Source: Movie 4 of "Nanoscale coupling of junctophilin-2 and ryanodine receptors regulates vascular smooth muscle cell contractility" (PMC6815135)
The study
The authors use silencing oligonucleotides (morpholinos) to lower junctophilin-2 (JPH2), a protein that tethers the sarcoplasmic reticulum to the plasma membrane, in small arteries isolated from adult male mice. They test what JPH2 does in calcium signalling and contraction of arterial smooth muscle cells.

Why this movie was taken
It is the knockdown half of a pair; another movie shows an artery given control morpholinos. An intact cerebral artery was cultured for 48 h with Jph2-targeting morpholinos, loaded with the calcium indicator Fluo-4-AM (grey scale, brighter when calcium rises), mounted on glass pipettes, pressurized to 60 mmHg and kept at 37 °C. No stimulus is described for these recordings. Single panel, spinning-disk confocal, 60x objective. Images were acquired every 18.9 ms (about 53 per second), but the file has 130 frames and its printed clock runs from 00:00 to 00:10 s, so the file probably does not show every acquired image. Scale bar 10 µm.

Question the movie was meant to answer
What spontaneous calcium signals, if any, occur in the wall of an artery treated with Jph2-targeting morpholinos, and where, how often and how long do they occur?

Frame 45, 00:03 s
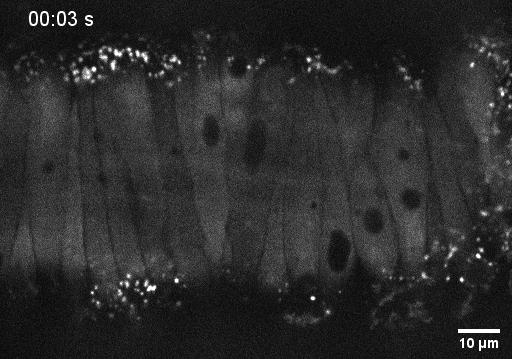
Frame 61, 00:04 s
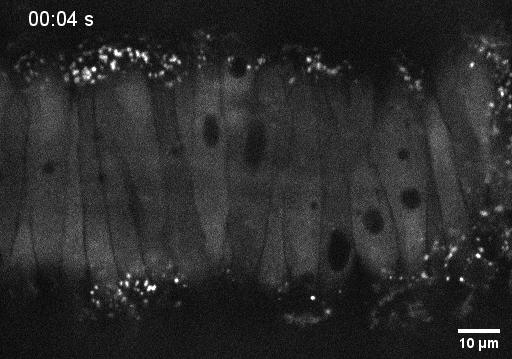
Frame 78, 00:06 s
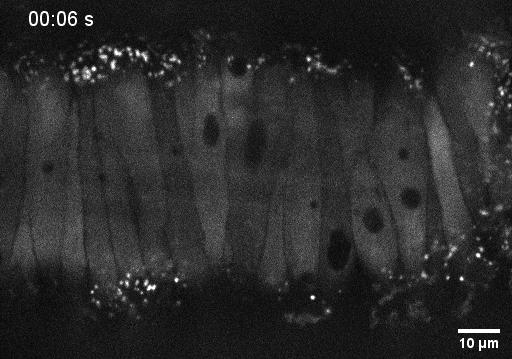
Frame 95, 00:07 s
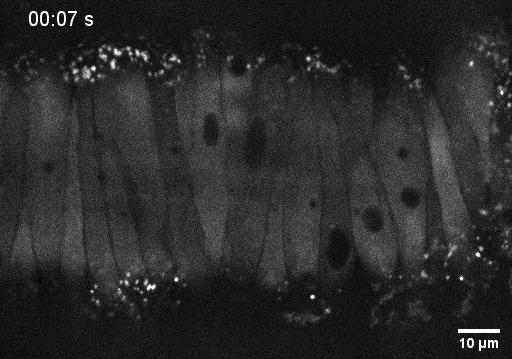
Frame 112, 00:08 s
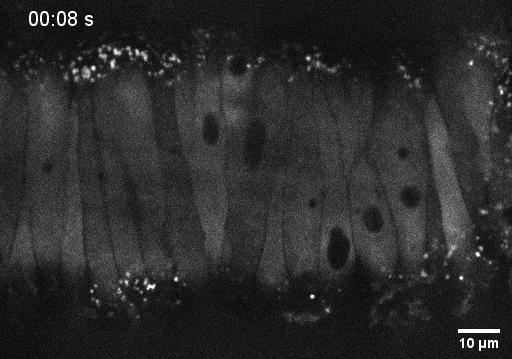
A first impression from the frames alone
One muscle cell steps from isolated flares to a summed, sustained calcium rise. Seen: the cell fades early and is dim by frame 26. It gives a weak patch at about frame 37, stronger flares near 48, 56 and 63-67, then stays raised along its length from about frame 71 to the end. It is the brightest muscle cell late in the movie, while its immediate neighbours stay near their own level. The flares seem to come closer together before the plateau, and each starts before the last has cleared. Known: waves and sparks in pressurized arteries are usually transient. Inference: release may outrun SERCA and plasma membrane extrusion, or a self-reinforcing entry step (store-operated, TRP or voltage-gated) may hold this cell up. Weaker membrane tethering could in principle favour spread over local signalling, but a damaged or dying cell could look the same.

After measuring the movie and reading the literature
Local calcium flares build into seconds-long cell-wide rise
In one artery muscle cell, brief local calcium flares piled up until the whole cell stayed bright for several seconds; the control artery also has seconds-long rises, in more cells, and some recover, so nothing here ties the event to the knockdown.

Arterial muscle cells release stored calcium as local sparks and as cell-wide waves. The first reader saw one slender cell in a Jph2-morpholino artery pass from isolated flares to a lasting rise. That is real, for one cell of one artery. It begins bright, falls to baseline in about 1.7 s, then fires near its upper end at frames 37, 48, 55 and 63. The level before each flare climbs from 25 to 44, and the cell ends at 2.9 times baseline while its neighbours stay flat. One-frame local jumps, stable mid-cell width and no saturation exclude focus or display as the main cause.

Two details were missed. A second site, at the lower end, switches on at frame 70-71 and ends brightest while the upper site subsides, so this is not one plateau. And the cell was already elevated and recovering when the clip began.

The mechanism is untested: no channel block, viability dye or longer recording exists. Flares do begin before the last has cleared, but the detected flares with a fixed clearance rate predict a final level of 32-37, not 80. Undetected small releases, calcium entry or slower clearance must add to them, and the clip ends before any recovery, so damage is not excluded.

Does JPH2 matter? One artery per group cannot say. By the same automatic measure, seconds-long rises form 7 regions in the control artery and 2 in the knockdown (24% and 10% of tiles); 3 of the 7 control regions return towards baseline within the clip. That speaks against a knockdown-specific event. Against my reading, a strict test for a rising staircase of flares marks larger patches in the knockdown movie (42 tiles in two cells) than in control (26 scattered tiles), although a looser threshold reverses the order (93 against 139). Backgrounds also differ between the movies. The paper's group data show no change in sparks (Fig. 3) or in caffeine and UTP responses (Fig. S6), though none of these measures spontaneous held rises.

The paper prints this cell, bright, in Fig. 3A, without a region on it, and analyses only sparks. Summation of sparks into prolonged cell-wide oscillations is published for intact retinal arterioles (PMC2638024), and asynchronous 3-4 s waves in most cells of pressurized mouse mesenteric arteries (PMC10663617). I therefore judge this a clear instance of known behaviour in another artery. The useful follow-up is minutes-long recording in both groups, scoring duration and recovery of whole-cell rises, with calcium entry or ryanodine receptors blocked.

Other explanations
These can overlap. 1) Extra Ca2+ entry (voltage-gated, TRP, store-operated), slowed SERCA/extrusion or many undetected small releases contributing beside the flares: some such extra term is needed by the failed fixed-clearance sum; entry or slowed clearance specifically about 35%; for: apparent decay lengthens 6.5 to 35-46 frames and mid-cell level climbs smoothly; against: ongoing release looks the same. 2) JPH2-knockdown-specific effect: about 6%; for: strict staircases larger in this movie; against: 7 control vs 2 knockdown slow regions, and unchanged group data for sparks, caffeine and UTP; one artery per group. 3) Damaged or dying cell: about 10%; for: ends at its maximum, no recovery filmed; against: earlier fall, waxing and waning, focal events to the end. 4) Focus, contraction, drift or display: below 3%; against: one- to two-frame local jumps, stable mid-cell width, flat neighbours.

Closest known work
Nearest: PMC2638024 (opened at matching passages), intact rat retinal arterioles at 37 C: sparks 'could summate to produce prolonged Ca2+-oscillations and contraction', with activity at spark sites often preceding widespread rises lasting seconds. Same: the sequence. Differs: vessel, species, pressure, morpholino; a second site joins here, and the end is not seen. What is left as new: only this instance in a cultured pressurized mouse cerebral artery. PMC10663617 (opened at passages): pressurized (60 mmHg) mouse mesenteric arteries, waves in 8 of 10 cells, 3-4 s each, 9 per cell per minute; does not describe flare build-up. PMC6721949 (opened at passages): JP2 couples sparks to BK current; no held rise in passages read. PMC8947769 (opened at passages): loss of STIM1, another junction protein, leaves spark frequency unchanged but makes sparks larger, wider and longer in isolated cerebral artery cells; a relevant lead for rival 2, but not JPH2 and not a cell-wide held rise. PMC3170618 (opened): reference-list hits only.

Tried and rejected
Focus, drift and saturation as causes. Fixed-clearance summation failed. An earlier tile measure gave 37% control against 12% knockdown tiles above 1.3 F0 for 2 s; hand-picked control cells gave peaks of 1.5-3.5 F0 in 7 of 7, with two back to about F0, but these were chosen for activity. First flare test in control scaled the threshold to each band's own variability and so penalized active cells; replaced by a pixel-noise threshold, which shows staircases in control but less strongly at strict settings. Control has a higher background (36 against 25), so F/F0 and tile fractions are not strictly comparable. Region grouping by correlation may merge neighbouring cells, so 7 and 2 are regions, not exact cell counts. Widths at y 130-150 and 230 were unreliable and are not used as evidence.

